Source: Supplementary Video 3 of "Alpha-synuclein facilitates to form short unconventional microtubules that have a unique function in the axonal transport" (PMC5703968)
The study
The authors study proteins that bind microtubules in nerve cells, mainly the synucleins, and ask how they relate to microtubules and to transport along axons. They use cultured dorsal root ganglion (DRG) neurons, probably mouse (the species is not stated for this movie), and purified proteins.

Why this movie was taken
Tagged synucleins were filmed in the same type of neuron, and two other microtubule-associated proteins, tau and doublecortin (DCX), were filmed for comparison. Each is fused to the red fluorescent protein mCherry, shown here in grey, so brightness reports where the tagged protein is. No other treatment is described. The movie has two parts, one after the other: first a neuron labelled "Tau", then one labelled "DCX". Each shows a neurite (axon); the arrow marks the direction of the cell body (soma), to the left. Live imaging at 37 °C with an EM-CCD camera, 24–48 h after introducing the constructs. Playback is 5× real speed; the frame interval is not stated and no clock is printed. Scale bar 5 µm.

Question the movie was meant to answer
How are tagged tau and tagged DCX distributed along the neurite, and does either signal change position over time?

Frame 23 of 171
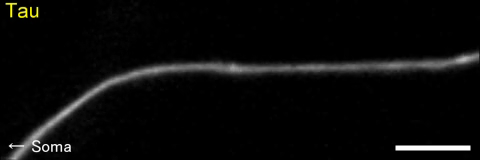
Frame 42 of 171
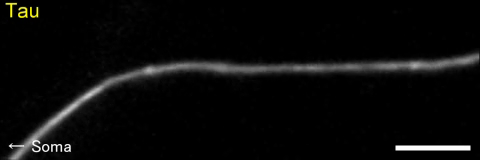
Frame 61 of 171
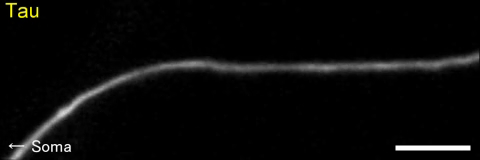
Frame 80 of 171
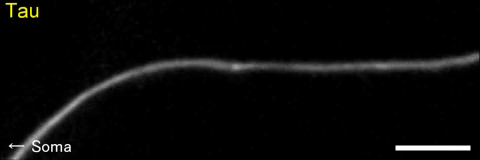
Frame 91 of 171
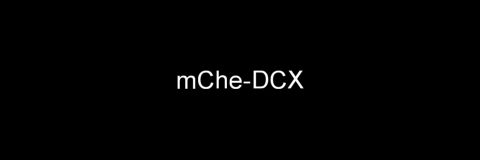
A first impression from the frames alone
Tau rides in two fast packets toward the soma on top of a continuous tau pool, and only one packet visibly thickens the axon. Frames show two compact tau concentrations each travelling about 15 µm toward the soma, while tau between them stays continuous. The leader comes to carry a bulge (frames 56-65). The distal one moves as far with no obvious widening. Lattice-bound tau is generally described as hopping or diffusing briefly and moving net by slow transport, so a compact packet running one way is unexpected. Displaced or locally thickened cytoplasm could explain the leader; it explains the unthickened spot less well. That leaves tau attached to a carrier (inference), or an organelle below the resolution limit with tau-rich cytoplasm around it.

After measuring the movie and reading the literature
Tau-tagged spots ride steadily toward the cell body
In the one nerve fibre filmed, two of two clear moving tau spots travel about 15 µm toward the cell body over a steady tau background; the paper already reports mobile tau spots, and what carries them was not tested.

What carries the spots could not be tested: no organelle, volume or tubulin marker was filmed with tau. What is seen is this.

In the one tau axon, two of two clear moving spots go toward the soma. Straightening the axon and plotting brightness against time gives two clean lines on a tau background that stays almost still. The leader covers 14.0 µm before reaching the soma edge and the distal spot 16.1 µm, at 0.32 and 0.27 µm per frame, with runs and pauses. Each is about 0.7 µm long and locally 1.3-1.6 times as bright as the axon without it. The frames show no splices, saturation or heavy bleaching.

The thickening claim must be narrowed. The leader's profile widens gradually, to +0.46±0.05 px (about 14%) at frames 56-64. The distal spot shows almost nothing late (+0.02 to +0.07) and is slightly narrow early (-0.15), but it too widens briefly, by up to 0.5-0.6 px at frames 47-48. One spot against one spot, on different stretches of an axon about as wide as single puncta in the paper's other movies, cannot establish two kinds of carrier. A purely local volume increase could account for the leader and fits the distal spot less well, but that test is weak.

Such motion is ordinary for cargo here. LysoTracker spots in Movie 5 go mostly toward the soma; two independent ones gave 0.19-0.43 µm per frame. Yet synuclein, dynein-chain and VP26 puncta also go toward the soma, so speed and direction do not single out lysosomes. In the single DCX field nothing moves, and an artificial spot of tau's full brightness would have stood out; dimmer ones might not. That field lies next to the soma.

My reading, at 0.45, is a degradative-type organelle carrying mCherry-tau or its acid-stable tag. The authors infer short mobile microtubules instead, which this movie cannot exclude. Punctate endogenous tau in fixed cells speaks against a pure tag artefact.

The first reader's surprise, that tau should move only by hopping or slow transport, does not conflict with a minor tau pool riding on carriers. The source paper already states that only punctate mChe-tau is highly mobile over a fibrous background, citing an earlier report. It gives no tau direction, speed or width in the passages and figures examined. What is left as new is measurement of two spots. A free-volume marker together with LysoTracker or LC3 would separate the readings.

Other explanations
1. Short mobile microtubule fragments coated with tau (the authors' reading). 0.25. For: mobile tubulin co-moves with αSyn (Movie 4, viewed; text), and the Discussion calls the tau spots mobile MT fragments. Fragment length 0.2-2.4 µm fits 0.65-0.77 µm. Against: no tubulin channel was imaged with tau; their model stresses anterograde transport and both spots here are retrograde. Untested here.

2. Displaced or locally swollen cytoplasm, tau reporting volume only. 0.15. For: the leader widens by +0.46 px, within the 0.22-0.61 px simulated for a 1.5-fold area; the distal spot reaches +0.5 to +0.6 for two frames. Against: the distal spot keeps a 1.43-1.58-fold peak while widening by -0.15, +0.02 and +0.07 px in three of four windows. The test is weak: puncta in Movie 5 have 10th-percentile sigma of 3.0-3.3 px, as wide as the axon (3.0-3.8 px), and the simulation did not go above 2.9 px or include blur along the axon.

3. Tau aggregate or condensate on a motor, or a non-degradative vesicle. 0.13. Nothing discriminates.

4. Artefact. Under 0.02. Two long continuous tracks against a stationary background. The bend moves 1-2 px sideways and may add to the leader's width, though neighbouring positions do not widen.

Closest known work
Nearest opened: PMC5703968 (source). Same phenomenon: mobile tau puncta over a static tau pool. Left as new: only direction, step size and width for two spots in the authors' own movie.
PMC3931630 (opened at passages): mCherry resists acid quenching, is used for autophagic flux and can be cleaved from fusions in lysosomes. Not neurons, not tau.
PMC11537874 (opened at passages): review stating autophagosomes move mainly retrogradely in axons. The passages read show no moving tau spots.
PMC4932628 (abstract opening only): mobility of endogenous tagged and overexpressed tau by photoconversion and FRAP in hippocampal cultures.
PMC7522022 (abstract opening only): raises tau as kinesin cargo.
PMC7596180 (abstract opening only): tau clearance by autophagic-endolysosomal networks.
Earlier fluorescent-tau transport papers recalled from memory were not found by search and are not relied on.

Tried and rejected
- Coupled motion of the two spots: smoothed speed correlation 0.45, raw 0.30; circular-shift null 95th percentile 0.42. Borderline, one pair; not claimed.
- Tau swept from the flanks: flank offsets -39 to +44 against peak excess 410-566, no consistent sign.
- DCX puncta hidden by haze: rejected only at tau's full brightness (injected SNR 15.0). At half brightness SNR is 7.3, close to the 6.2 reached by the 99.9th percentile of real DCX residuals; at quarter brightness 3.3. No automatic line detector was run, so dim DCX puncta are not excluded.
- Splicing, saturation, bleaching as the source: rejected.
- Original file metadata for the frame rate: not available.
- LysoTracker trace seeded at column 250: stuck on a stationary spot, discarded.
- Early width fit of the spot's excess alone gave leader sigma 5.5 px late; not used because the axon bends there.

